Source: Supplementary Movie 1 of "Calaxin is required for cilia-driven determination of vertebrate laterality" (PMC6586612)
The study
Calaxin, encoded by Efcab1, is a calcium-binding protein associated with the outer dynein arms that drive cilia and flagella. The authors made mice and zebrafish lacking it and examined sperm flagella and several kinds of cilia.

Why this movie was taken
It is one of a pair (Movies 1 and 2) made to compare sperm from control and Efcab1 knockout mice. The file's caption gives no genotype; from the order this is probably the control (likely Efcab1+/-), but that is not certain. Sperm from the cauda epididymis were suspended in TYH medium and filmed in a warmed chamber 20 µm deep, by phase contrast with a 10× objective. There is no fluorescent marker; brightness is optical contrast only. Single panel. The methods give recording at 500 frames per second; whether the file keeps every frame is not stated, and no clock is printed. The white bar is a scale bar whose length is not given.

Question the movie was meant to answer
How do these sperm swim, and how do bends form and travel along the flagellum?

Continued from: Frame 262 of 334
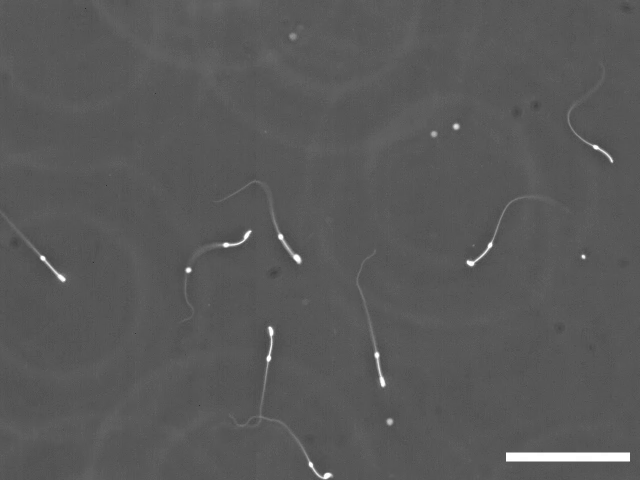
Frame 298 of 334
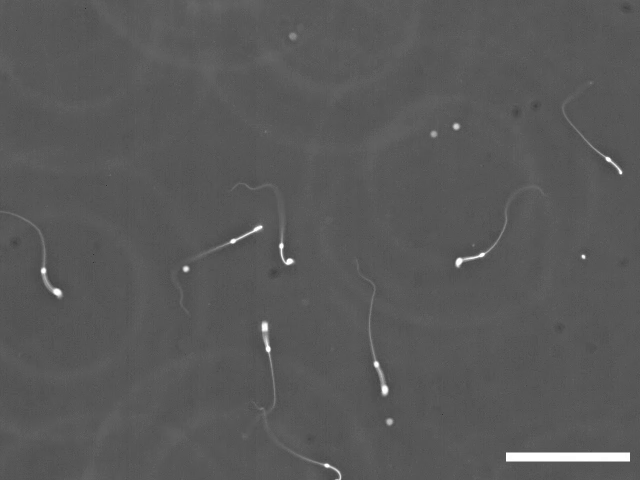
Tailward-moving bends continue to drive forward swimming, but cells spend very different times between handovers. The sperm beside the round body holds its midpiece hook through frame 292, then straightens by 298. Its thin distal tail undulates throughout, so bending continues there while the midpiece is held, probably until opposing dyneins and elastic recoil release it.

The central sperm curves its midpiece slightly by 268. This bend moves down the principal piece and becomes a distal kink by 298, while an opposite midpiece hook forms by 280 and opens after 292. That hook is deepest near 288, about 36 frames after the last deep hook near 252, and it faces the other way. The cell is also straight again 36 frames after 262 with its distal kink reversed. One beat of about 36 frames, with roughly half a roll in each, explains both.

The upper-right sperm repeats nearly the same shape at 268 and 298, with its droplet farther headward, supporting net advance. The upper crossing sperm's head and midpiece blur and foreshorten by 298, probably as it rolls.

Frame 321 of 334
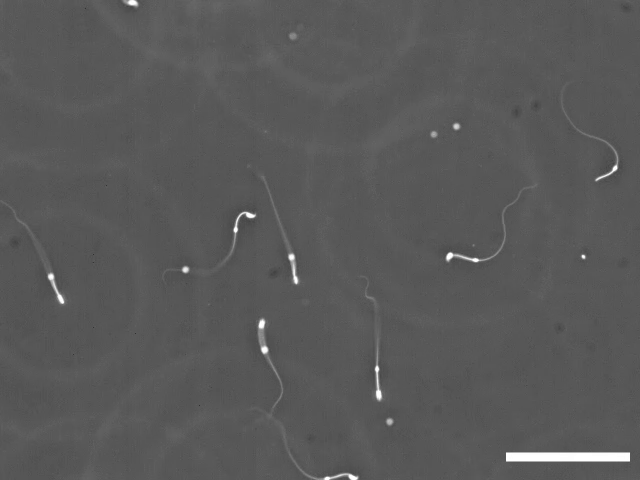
Dynein-driven sliding again seems to build and release midpiece bends in turn. The upper-right sperm shows the contrast in speed: its midpiece changes little until frame 313, then swings over by 321 (about 16 ms if none were dropped), leaving a tight bend around and beyond the droplet. The left sperm holds its hook to 309 and opens it largely by 313, a release elastic recoil could assist.

The sperm beside the round body forms a midpiece curve by 306, passes it beyond the droplet by 309–313, then hooks oppositely behind the head. The round body stays put and ends farther from the droplet along the flagellum, so it is probably not attached to one fixed point.

The central sperm's midpiece stays nearly straight while its thin tail makes tight waves. Its proximal principal piece blurs, so some bending may be out of plane, and continued straightness does not mean arrest. Its droplet moves slightly headward, so the cell still advances.

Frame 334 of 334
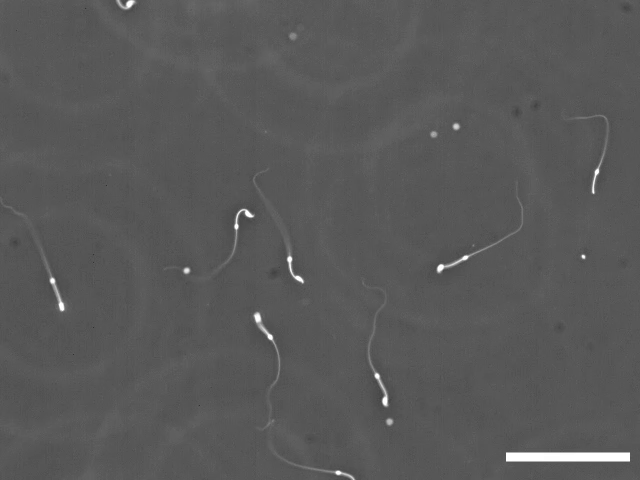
The dyneins complete more head-to-tail handovers as the movie ends. The upper-right sperm's bend, near its droplet at frame 321, is a sharp turn far down the principal piece by 334 (26 ms if none were dropped). The right-hand sperm deepens its midpiece arch by 327, then straightens it by 332 as the curvature passes tailward.

The central sperm's straight midpiece curves by 327 and passes its bend to the proximal principal piece by 332–334. Its head turns from narrow to hooked and its blurred tail sharpens, so rolling probably also brings hidden bending into view, supporting beating rather than arrest. The upper crossing sperm's midpiece sharpens similarly as an S-shaped wave forms.

The sperm beside the round body keeps its midpiece hooked while its tail tip moves.

Overall, bends arise at the front of the flagellum and travel tailward. Each cell tracked throughout has advanced about three to four midpiece lengths in 334 frames, with probable rolling. These cells alone cannot show what calaxin does; that needs the paired movie and confirmed genotypes.

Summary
Each sperm drives itself forward with waves travelling from midpiece to tail tip. From other work, dynein arms slide neighbouring doublets, and sliding that switches sides produces alternating bends. All flagella with midpieces in view beat from the start, each at its own phase, including one at the upper right that has lost its head. The central sperm shows the handover at frames 42–47: its midpiece recurves while the older bend runs into the principal piece. Midpiece hooks often open within a few frames, as at 255–262, perhaps helped by elastic recoil.

The beat is lopsided in time. In the headed cells the brief half usually lasts 6–10 frames (12–20 ms if none were dropped), while the opposite bend is held from about 12 to 50. Hold time therefore sets most of the cycle. The central sperm hooks deeply about every 35 frames (14 beats per second), the upper crossing sperm every 22 between frames 179 and 286 (23 per second), and the right-hand sperm every 21–35.

Over 334 frames (about 0.67 s), tracked droplets moved roughly 3–4 midpiece lengths. The sperm beside the round body swam past it, nudging it slightly.

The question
The movie largely answers it. These sperm swim progressively, with side-to-side head swings on top. Bends first appear in the midpiece, cross the droplet, and move along the principal piece while the opposite bend forms behind the head. The clearest sequences are the right-hand sperm at 163–170, the upper crossing sperm at 177–185 and the central sperm at 224–249. In the thin tail, bends become tighter.

Rolling decides how the lopsided beat steers. The central sperm's deep hooks often swap sides from one beat to the next, and its path is nearly straight. The left sperm and the one beside the round body keep their hooks mostly on one side and turn by roughly a right angle. This matches other mouse sperm, in which rolling cells swim straight and non-rolling cells circle [PMC4354980].

Rolling and defocus still hide some bends. Calaxin's role cannot be judged without the paired movie, confirmed genotypes and many more cells.

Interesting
Held midpiece, moving tail: the sperm beside the round body kept its midpiece hooked at about 172–214 and 258–292 while distal bends continued. Midpiece switching and distal propagation may be controlled separately, with the hold as the adjustable part. In Ciona sperm, calcium and calaxin promote asymmetric waves by attenuating sliding in the reverse bend [PMC10061002], so calaxin might affect this hold in mice. I am fairly sure of the observation; the link is a guess. Measuring hold times in both genotypes at set calcium levels would test it.

Hook side and turning: the right-hand and upper crossing sperm each changed the side of their held hook, and their paths then turned the other way. The path bends toward the hook's convex side. Confidence is moderate, with few turns seen. Longer three-dimensional tracks with roll angle would test it.

Swimming without a head: the headless flagellum forms bends and advances about as fast as its neighbours. Other work has also seen a headless mouse sperm swim [PMC4354980]. So the head is not needed to start or propagate bends. I am confident the head is absent; whether its loss changes the beat needs many such cells.

